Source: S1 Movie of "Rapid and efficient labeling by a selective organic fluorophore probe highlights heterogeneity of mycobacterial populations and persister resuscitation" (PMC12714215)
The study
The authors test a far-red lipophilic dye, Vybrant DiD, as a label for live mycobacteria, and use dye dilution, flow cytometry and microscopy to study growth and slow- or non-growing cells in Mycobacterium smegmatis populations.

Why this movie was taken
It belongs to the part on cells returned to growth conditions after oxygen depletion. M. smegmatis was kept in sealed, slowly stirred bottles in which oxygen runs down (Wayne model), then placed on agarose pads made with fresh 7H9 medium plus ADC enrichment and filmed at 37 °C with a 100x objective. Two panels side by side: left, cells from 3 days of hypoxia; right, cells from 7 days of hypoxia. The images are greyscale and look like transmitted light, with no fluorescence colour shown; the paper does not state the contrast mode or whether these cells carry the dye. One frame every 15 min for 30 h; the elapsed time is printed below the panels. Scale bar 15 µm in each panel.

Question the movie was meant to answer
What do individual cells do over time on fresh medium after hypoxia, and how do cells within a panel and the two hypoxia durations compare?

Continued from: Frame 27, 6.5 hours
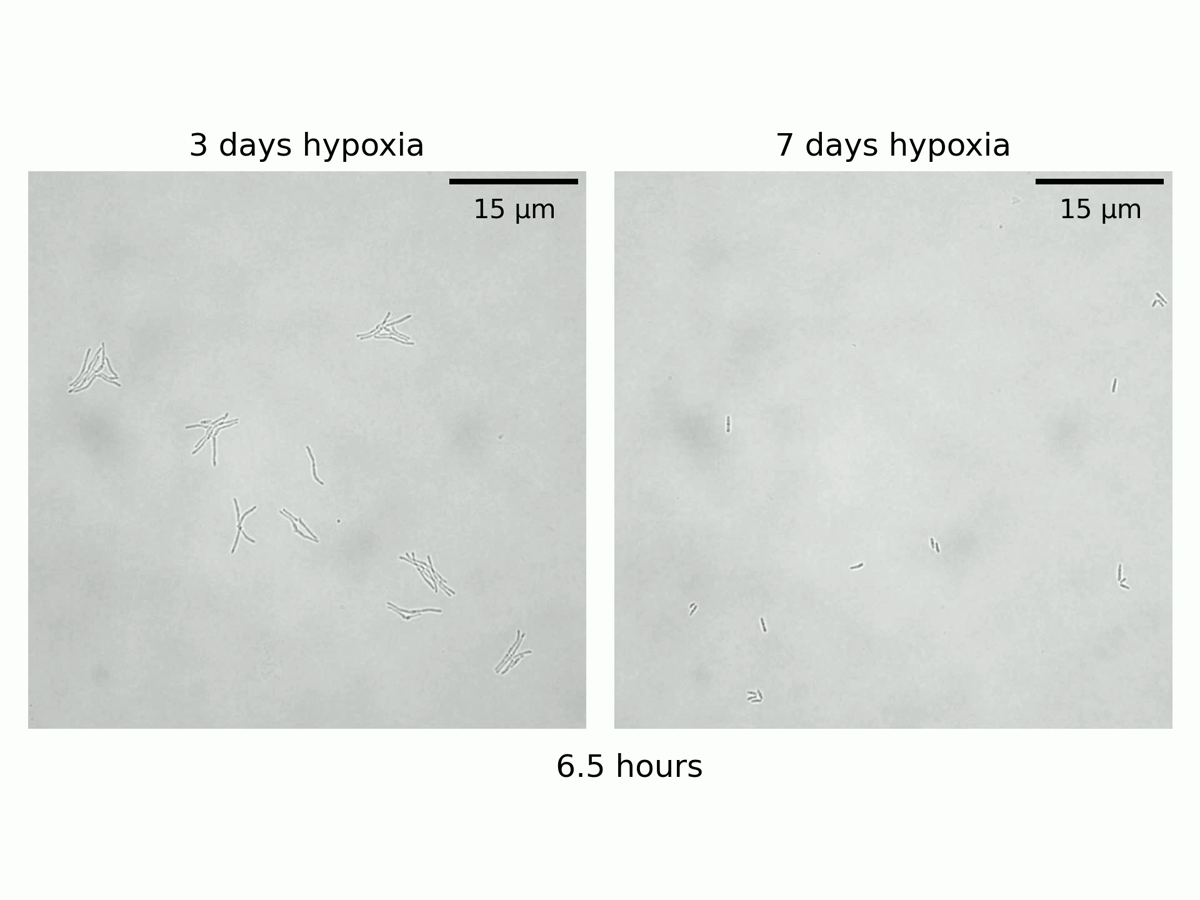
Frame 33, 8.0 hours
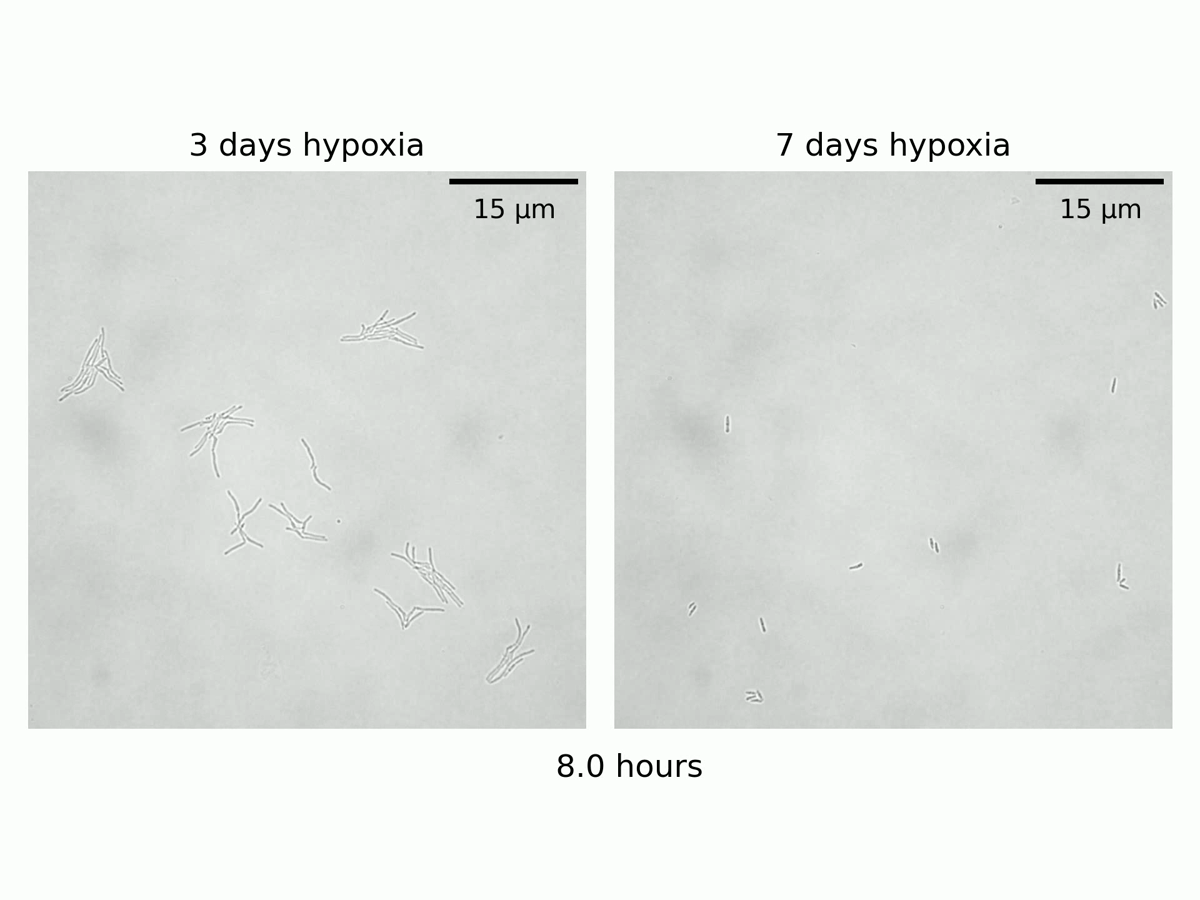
The 3-day cells have entered division as well as growth, so recovery now extends to completing the cell cycle. The low, nearly parallel pair opens into a wide V between 6.5 and 6.75 hours, and the hinge persists to 8 hours while the arms lengthen. Between 7.0 and 7.25 hours the K-shaped pair's long, straight side becomes sharply angled, and the lens-shaped pair then puts out separate side arms. Abrupt bends that last fit V-snapping, probably as the outer wall tears beside a finished septum, although the septa are not resolved. The lowest group's bent rod now looks more like a smooth curve, which favours bending under crowding there over division.

The central end-to-end pair grows from about 5.0 to 6.9 µm, close to a three-hour doubling pace.

Most 7-day cells show no convincing elongation. The cluster near the lower edge is a possible exception: its span, flat near 2.0 µm for seven hours, reaches about 2.2 µm by 8 hours, which could be rods starting to extend or merely shifting. Lag in most of this population is already more than twice that of most 3-day groups.

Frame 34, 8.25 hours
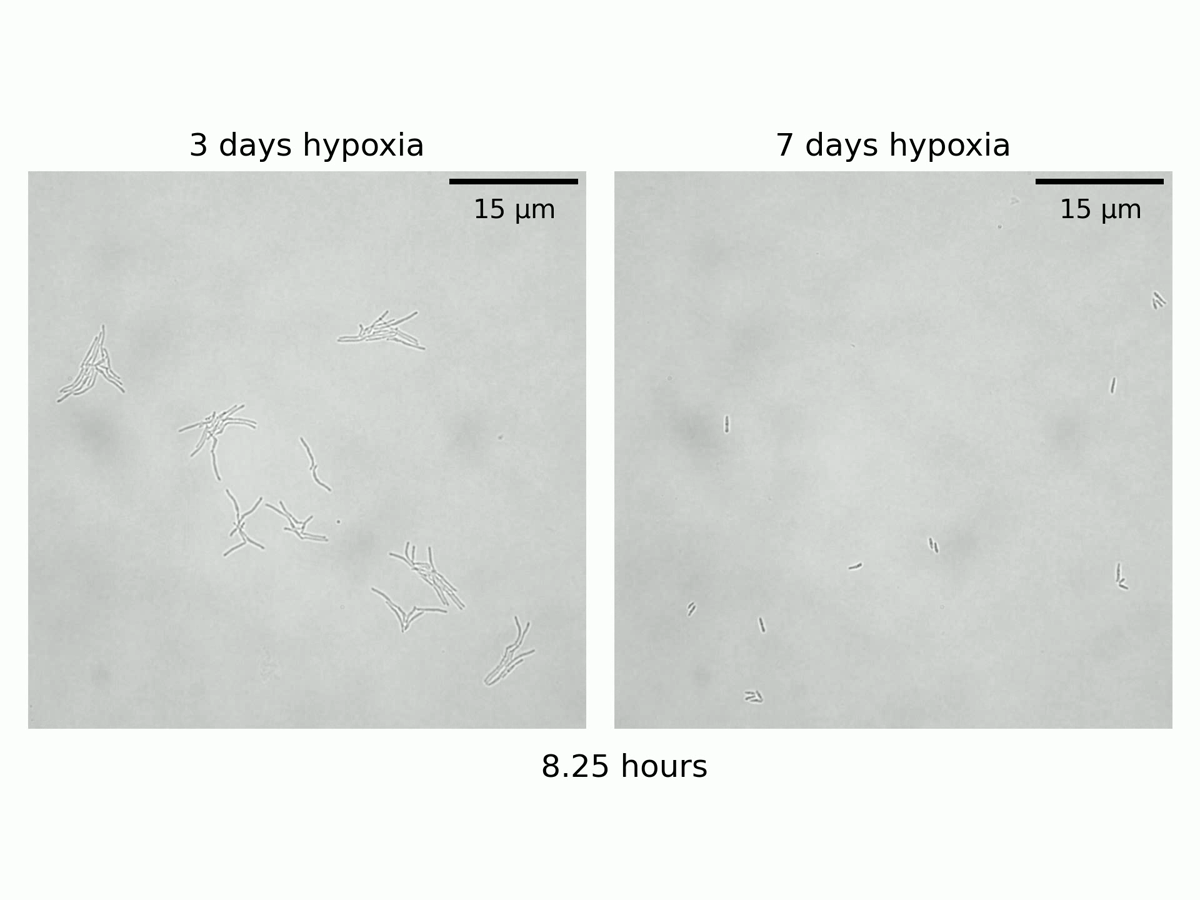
The 3-day cells keep elongating after their first apparent divisions, so division has not visibly interrupted wall synthesis. The wide V formed by the low pair persists, and its outer tips move apart by roughly 8-9% in this step. Its apex no longer ends in a simple point: short tips now project at the hinge, as they do where the K-shaped pair's rods cross. New ends extending past one another is what growth at both poles of separated or hinged neighbours would produce, which strengthens the V-snapping interpretation. The uppermost group spreads by about 5-6%, near the earlier pace, and the long rod trailing from the central cluster also extends. The central end-to-end pair gains about 4%, and its two inner ends now overlap side by side instead of abutting. No new abrupt bend is resolved.

Among the 7-day cells, the lower-edge cluster has widened a little more and is now about 15% longer than its long-held baseline, so it is probably leaving lag. The isolated beaded rod keeps its length and dense spots, and the other rods and pairs are unchanged within measurement error. No outgrowth in them for over eight hours means a long lag, dormancy or death, still indistinguishable.

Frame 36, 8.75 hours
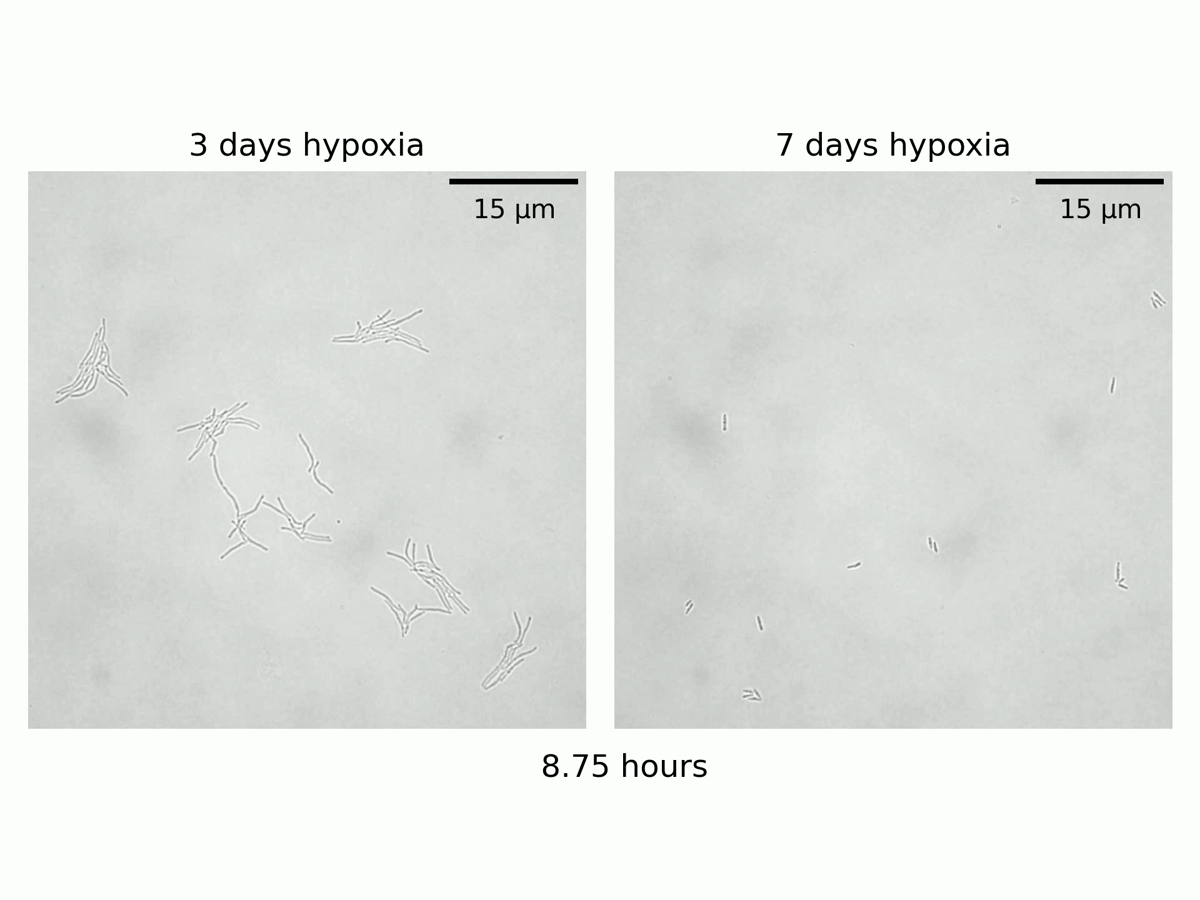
The 3-day microcolonies are growing into one another while elongation continues at about its earlier pace. The long rod trailing from the central cluster and the upward-pointing rod of the group below were about 1.5 µm apart at 8.25 hours. They approach over the next two steps and now meet tip to tip in a continuous-looking arc. This apparent long filament is therefore a junction between separate groups, not one undivided cell. The tips' advance fits polar growth on both sides, although pushing from within each group could contribute. The right arm of the wide V similarly reaches the neighbouring fan.

The central end-to-end pair lengthens by about 10% in half an hour, close to the 12% expected for a three-hour doubling time. Its inner ends, and those at the V and K hinges, now stick out as short side branches: neighbouring cells are extending their inner poles past one another, so both ends of these cells probably grow.

The first 7-day cells are leaving lag. The lower-edge cluster is now about a quarter longer than its baseline of 2.0 µm, and its rods have moved apart. The other rods hold their lengths within about 10%, and the isolated beaded rod is unchanged.

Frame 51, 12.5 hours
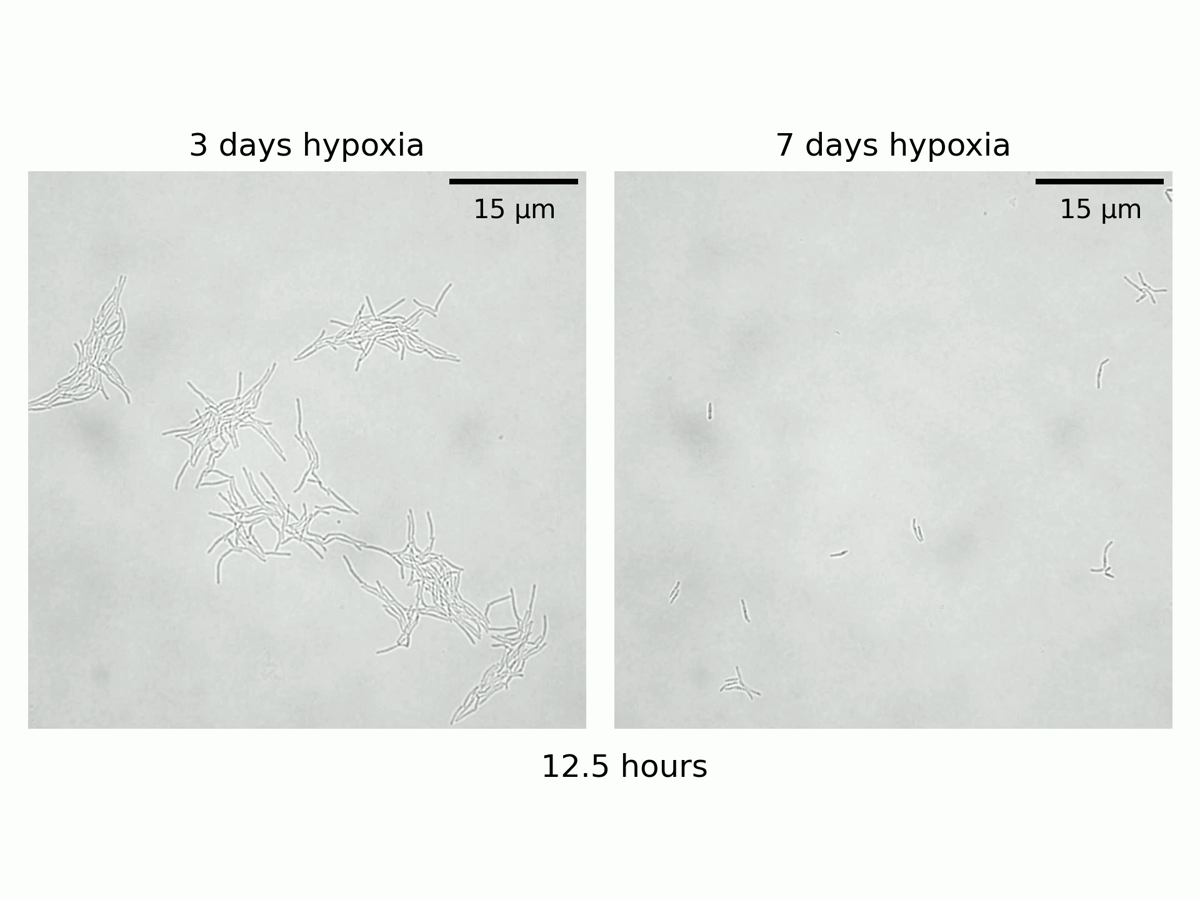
Nearly all the 7-day groups have now left lag, so their long stillness was delayed recovery, not death. After the lower-edge cluster, the group at the upper right edge, the single rod below it and the lower-left rods lengthen clearly by about 9-10 hours, the pair near the centre by about 11, and the short rod below centre by 11-12. By 12.5 hours the edge group spans about 5.4 µm against 1.9, and the single rod 3.7 against 1.8. Onset spreads over about 8-12 hours, typically six to seven hours later than after 3 days, probably because more must be repaired or resynthesised. In *M. tuberculosis* returned to air from the Wayne model, metabolic recovery and ribosome synthesis likewise precede division (PMC5005354).

Recovery differs even between touching cells. In the lower-right cluster one rod extends upward and another sideways, while two short, dark rods beside them, in a V, do not change. The isolated beaded rod also stays about 2 µm long.

The 3-day groups keep multiplying, and the central ones merge into a nearly continuous chain. The arc between two groups kinks by 9.5 hours, as expected if opposing tips buckle it or sisters snap. The central end-to-end pair roughly doubles its span, to about 15 µm.

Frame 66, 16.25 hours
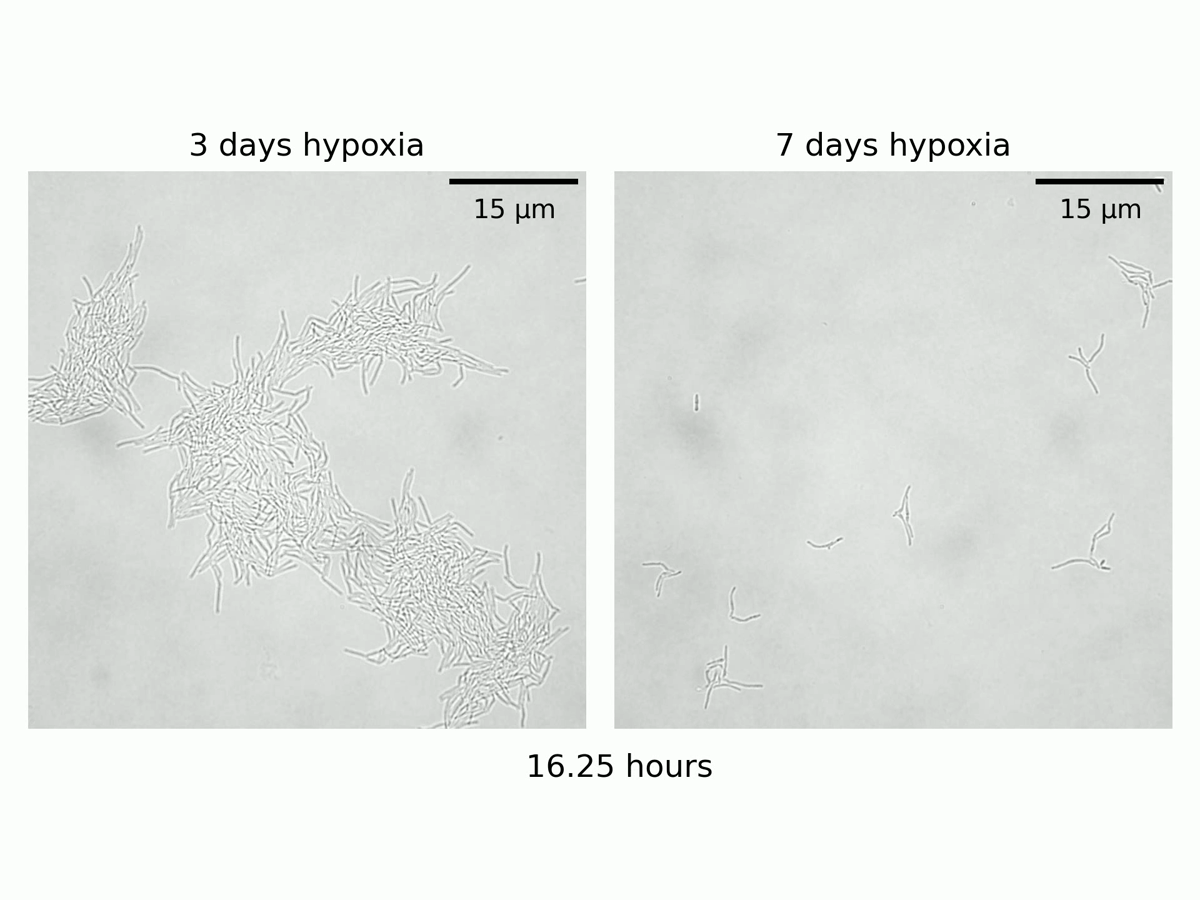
The 7-day population has now largely recovered, and some of its cells are dividing. The single rod below the edge group is the cleanest case: curved at 12.5 hours and about 4 µm long, it is a sharp V by 13.0 and a three-armed figure by 16.25, as V-snapping followed by regrowth would produce. The parallel pair toward the lower left bends from about 13.75 hours and ends as two angled arrangements, and the single rod below it is sharply bent by 15.5. The late rod below centre grows from about 2.2 to 4.2 µm, a doubling time near four hours, somewhat slower than the other groups. Seven days of hypoxia therefore mainly lengthened the lag, although the first elongation of some rods is a little slow.

Three rods have not restarted: the isolated beaded rod and the two short, dark rods in the lower-right cluster, whose immediate neighbours have grown several-fold. They are dead or much more deeply arrested. Growth in cells touching the dark pair makes a local lack of oxygen or nutrients an unlikely cause.

The 3-day groups fill their gaps and fuse into a dense sheet. Crowding hides individual divisions, but the sheet keeps expanding, so no oxygen or nutrient limit is evident yet.

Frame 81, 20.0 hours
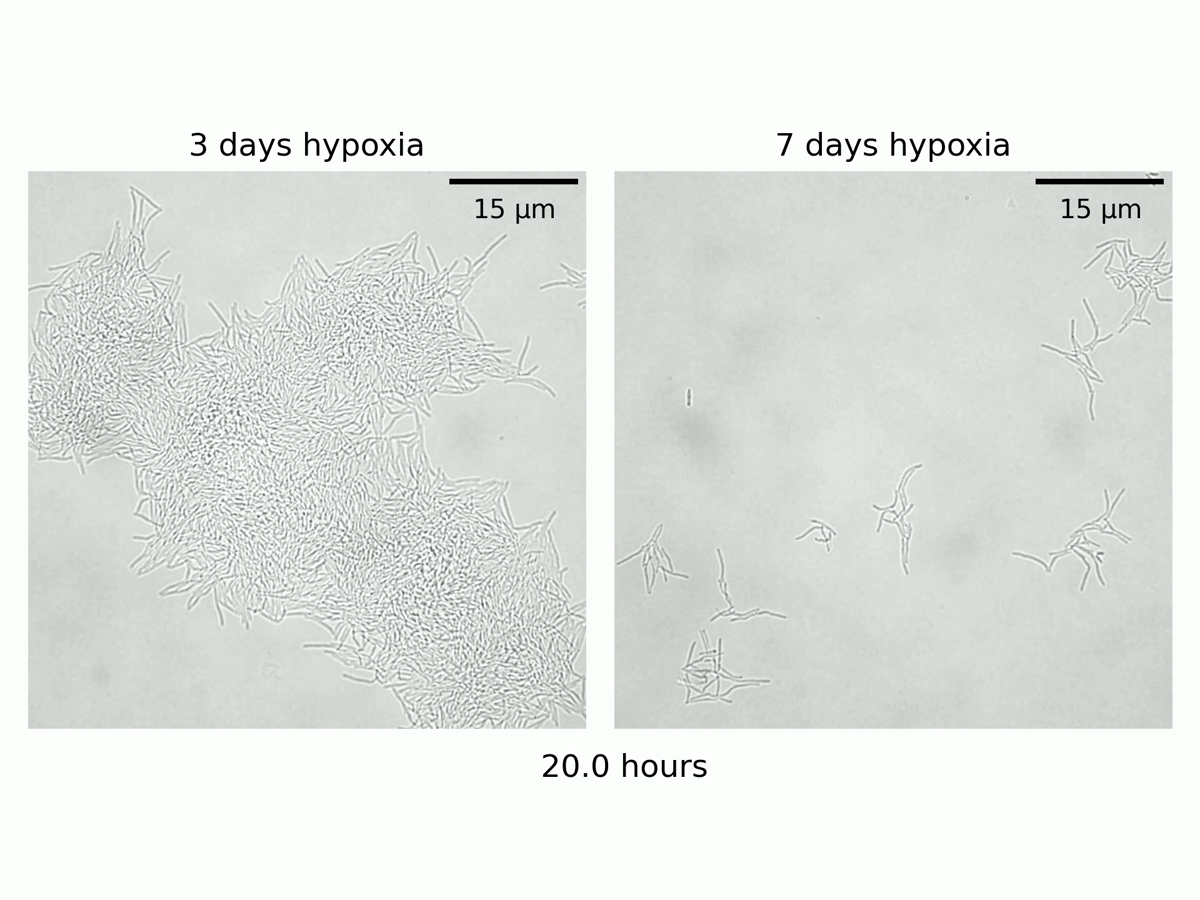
The 3-day cells are still growing and dividing, and their microcolonies have now fused into one sheet. Its area grows about 1.85-fold in 3.75 hours, well short of the 2.4-fold a three-hour doubling time predicts. Part of the shortfall is probably stacking: from about 18 hours, outlines inside the sheet increasingly give way to dense dots, as expected if compressed rods tilt upward or form a second layer, though defocus could contribute. Cells also leave across the lower edge. Rods still splay from the margin, so the margin at least is not starved; slower growth inside the sheet cannot be excluded.

The 7-day lineages meanwhile cover about 2.5-2.9 times their earlier area, a doubling time near 2.7 hours, so they have reached full speed after a long lag. The late rod below centre is sharply bent by 17.0 hours and a several-armed cluster by 20.0, as V-snapping and regrowth would produce. The star-shaped group near the centre grows from about 7 to 13 µm.

The isolated beaded rod remains about 2 µm long. The dark pair in the lower-right cluster is pushed round by growing neighbours but gains no length. A medium defect is unlikely there, but death and deep dormancy remain indistinguishable.

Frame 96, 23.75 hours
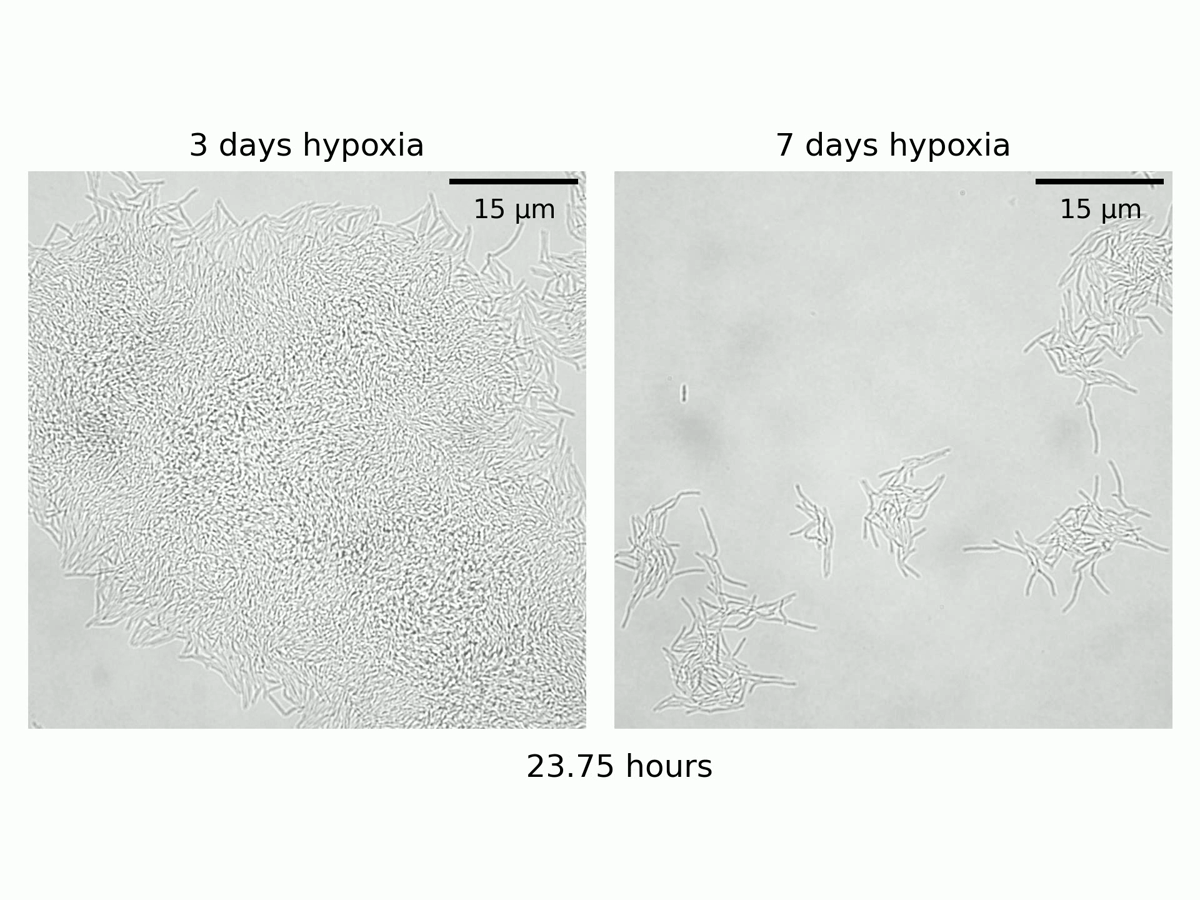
The 3-day sheet is probably now thickening as well as spreading. Dotted texture extends from scattered patches across most of its interior, while rods at the margin stay flat, splayed and individually resolved. That contrast favours compressed inner cells tilting or stacking over a general focus loss, though height cannot be measured. The bay on its right side closes by about 22 hours as both flanks grow into it. The sheet now fills most of the field and cells leave the frame, so its area can no longer give a growth rate.

The 7-day lineages keep multiplying and become microcolonies. Their covered area rises about 2.5-fold in 3.75 hours, a doubling time just under three hours. The late starter's cluster below centre extends from about 5 to 11 µm, and the neighbouring star fills in with rods. The two edge groups merge, and the lower-left groups join, two of them by about 21 hours and the third by now. Comparable mergers among the 3-day groups began at 8.75 hours, but their starting number and spacing differed, so this interval is not a measure of lag.

The beaded rod remains about 2 µm. The dark pair in the lower-right colony is still short at 22 hours, then becomes hidden as the colony closes over it.

